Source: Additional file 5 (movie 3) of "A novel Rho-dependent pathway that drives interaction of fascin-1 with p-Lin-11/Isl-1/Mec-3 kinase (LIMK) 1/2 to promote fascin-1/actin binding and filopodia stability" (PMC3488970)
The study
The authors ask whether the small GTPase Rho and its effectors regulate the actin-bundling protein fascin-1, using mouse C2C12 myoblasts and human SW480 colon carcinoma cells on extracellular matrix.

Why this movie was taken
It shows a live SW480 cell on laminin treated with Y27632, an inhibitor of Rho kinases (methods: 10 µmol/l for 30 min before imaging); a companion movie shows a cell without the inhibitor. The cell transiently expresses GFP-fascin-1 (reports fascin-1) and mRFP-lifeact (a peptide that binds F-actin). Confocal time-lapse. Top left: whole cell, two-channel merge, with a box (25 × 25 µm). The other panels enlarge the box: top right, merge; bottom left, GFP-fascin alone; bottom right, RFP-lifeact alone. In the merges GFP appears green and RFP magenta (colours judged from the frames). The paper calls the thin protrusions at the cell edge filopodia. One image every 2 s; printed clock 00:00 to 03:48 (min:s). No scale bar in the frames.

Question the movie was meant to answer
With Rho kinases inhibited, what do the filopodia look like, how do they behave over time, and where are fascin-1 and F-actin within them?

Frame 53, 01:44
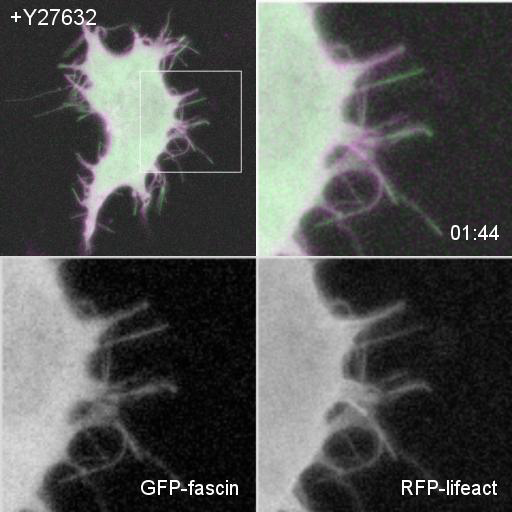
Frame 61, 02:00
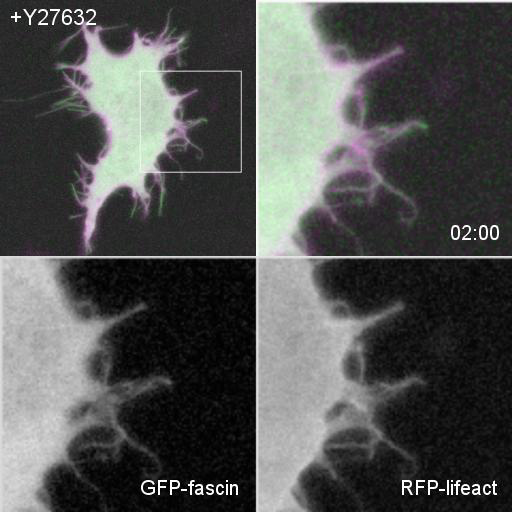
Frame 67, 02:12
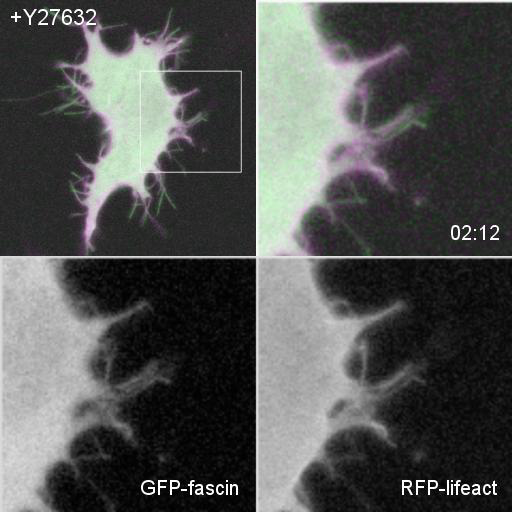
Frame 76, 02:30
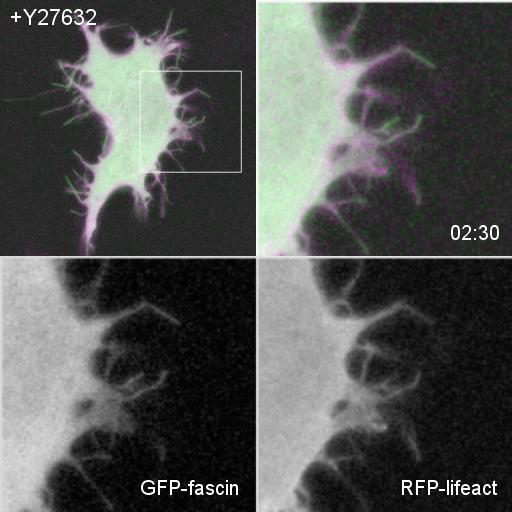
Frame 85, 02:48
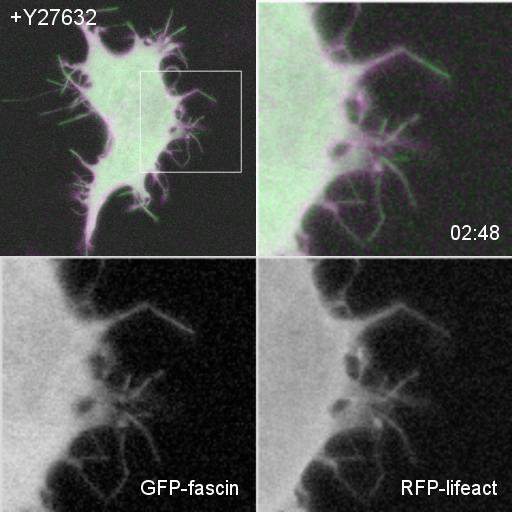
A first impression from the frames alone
A filopodium loses its bent arm within one frame, stays blunt for about 35 s, then extends a new, longer arm from the same kink. Seen: the arm disappears in both channels at 01:38. The shaft ends at the old corner with unchanged length until about 02:14, then a sharp arm advances from that point from about 2.5 to nearly 11 µm, at roughly 6-7 µm/min for much of that time. The new arm outgrows the old one (about 5-6 µm in early frames) and leaves the shaft at a shallower bend, so it is hard to explain as the old arm simply returning to focus. Inference: the corner may be the end of a surviving, anchored bundle that restarts polymerisation in a new direction after breakage or collapse. That would be a pause-and-restart mode using an old shaft as a platform. An alternative is a crank-like rotation of the kinked shaft out of and back into focus, followed by real growth. A single confocal plane cannot exclude this.

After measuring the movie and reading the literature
A bent cell finger folds away, then regrows
In one bent finger-like protrusion on a drug-treated cancer cell, the outer half swung out of sight within a few seconds, probably folding back towards its own stalk, and about half a minute later a longer outer half grew from the same corner in a different direction.

This is one filopodium in one cell. The movie has no z-series, membrane, tip or adhesion marker, so the old arm's fate, the site of growth and what holds the corner are untested.

The filopodium begins as a hook: a straight shaft, a sharp corner and an outer arm of 6-7 µm. The first reader saw the arm vanish at 01:38 and a longer one grow later from the same corner. Both are in the pixels, in both channels, and drift, splicing and bleaching do not explain them.

The loss needs a different description. Over four frames the arm swings about the corner from 80° to 102°. In the next frame it is gone from there, but a faint stripe stands at about 140°, close to the shaft, in both channels. The likeliest reading is a fold-back about the hinge. It rests on one faint frame. The shaft did not stay brighter, so joining the shaft is not supported, and severing during the fold remains possible.

The corner stays blunt for 34 s, with the shaft end constant within about 0.3 µm. A neighbour swings alongside and is gone 16 s before regrowth, so it is a poor source.

The new arm appears at 02:12 from under 1 µm, earlier and shorter than the reader stated. It advances at about 7 µm/min, nearly linearly after a faster start, to 10-12 µm in a new direction. A simple tilt of the old arm back into focus fits far worse. The new arm's fascin/lifeact ratio is 1.2-1.5, against 0.8-0.9 in the old one.

Three measurements limit this. Shaft signal steps up about 12% some 6 s before the arm shows, so a new bundle growing through the old shaft is not excluded. Slight lifeact haze lies in the path beforehand. The sharp fascin edge is partly due to alignment, and lifeact's is softer.

The source paper reports flexible, persistent filopodia; Fig S2C shows this hook as one still, and Fig 4E-F follows another filopodium. The nearest known work, PMC5651867, describes filopodia that pause and extend again with a sharp turn from an adhesion at the bend. What is left as new is the replacement of a lost arm from a lasting corner. None of four other movies, viewed on sampled frames, showed the full sequence, and pivoting loss occurs in a control cell. No link to Rho-kinase inhibition can be drawn.

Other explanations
LOSS. A. Breakage or disassembly in place: the arm is gone from its old angle in 2 s. Against: the preceding swing and the 140° stripe. About 15%; severing during the fold is not excluded. B. Swing out of the plane without folding back: many filopodia here blur as they sweep; the stripe would then need another source. About 10%.

REGROWTH. C. The old arm tilts back into focus. For: single plane, slight lifeact haze beforehand, fast first 12 s. Against: a rigid rod tipping in at constant angular speed fits worse (squared error 15.7 against 1.4 for a line in fascin; 18.9 against 2.3 in lifeact); longer final arm, different ratio. Only that simple tilt was tested. About 8%.

D. A second bundle inside the old shaft supplies the arm. For: summed shaft signal steps from 3197-3291 (frames 59-63) to 3621-3703 (64-69), about 12%, starting 6 s before the arm is seen, mainly fascin near the cell body. Against: similar values occur at frames 48-52, and width does not change. Not excluded: about 15%. The visible neighbour as supplier: under 3%, since it is rooted elsewhere, turned away by frame 58 and gone at 59, 16 s before regrowth.

E. Drift, splice or bleaching: excluded by checks.

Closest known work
PMC5651867 (passages opened), nearest. Myosin-X filopodia extend, slow, retract at the tip and extend again with a sharp change of direction (n = 85; about 2.4 µm per phase), with vinculin, Arp2/3 and integrin at the bend. Same: later extension from a bend in a new direction after a pause. Left as new: an already bent filopodium first loses its outer arm, and a longer one (10-12 µm) replaces it, without added myosin X; seen once.

PMC9068697 (passages opened): growth-cone filopodia bend, kink (about 90°) and break where fascin-rich and cofilin-rich lengths meet. Same: hinge between lengths of different composition. Differs: no regrowth in the passages read; neurons.

PMC8960877 (passages opened): filopodia sweep, rotate and buckle through shaft twist. Same: swinging. Differs: no arm replacement in the passages read.

PMC2910478 (passages opened): lateral filopodia move towards the cell body and disappear; collision and fusion of bundles noted. Differs: no restart at a kink.

PMC3488970 (source, opened): flexible filopodia only.

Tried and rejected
Automatic arm traces ran into neighbours in many frames before 67; only clean frames were used for length. The first fascin fit in a check (R² 0.66) was spoiled by one misread tip at frame 103; a check refits frames 67-102 from the printed, rounded values. Corner tracking before frame 67 was too scattered to use; it is steady to about 1 px only in frames 86-115. The kymograph shows no clear flow of marks, so the growth site is not shown. A search on Rho-kinase inhibition and filopodium bending found nothing closer. All 40 calls were used, so no further test could be added at this check; the check corrected the baseline frames (52 and 59-66, not 51) and gave more weight to the shaft brightness step.

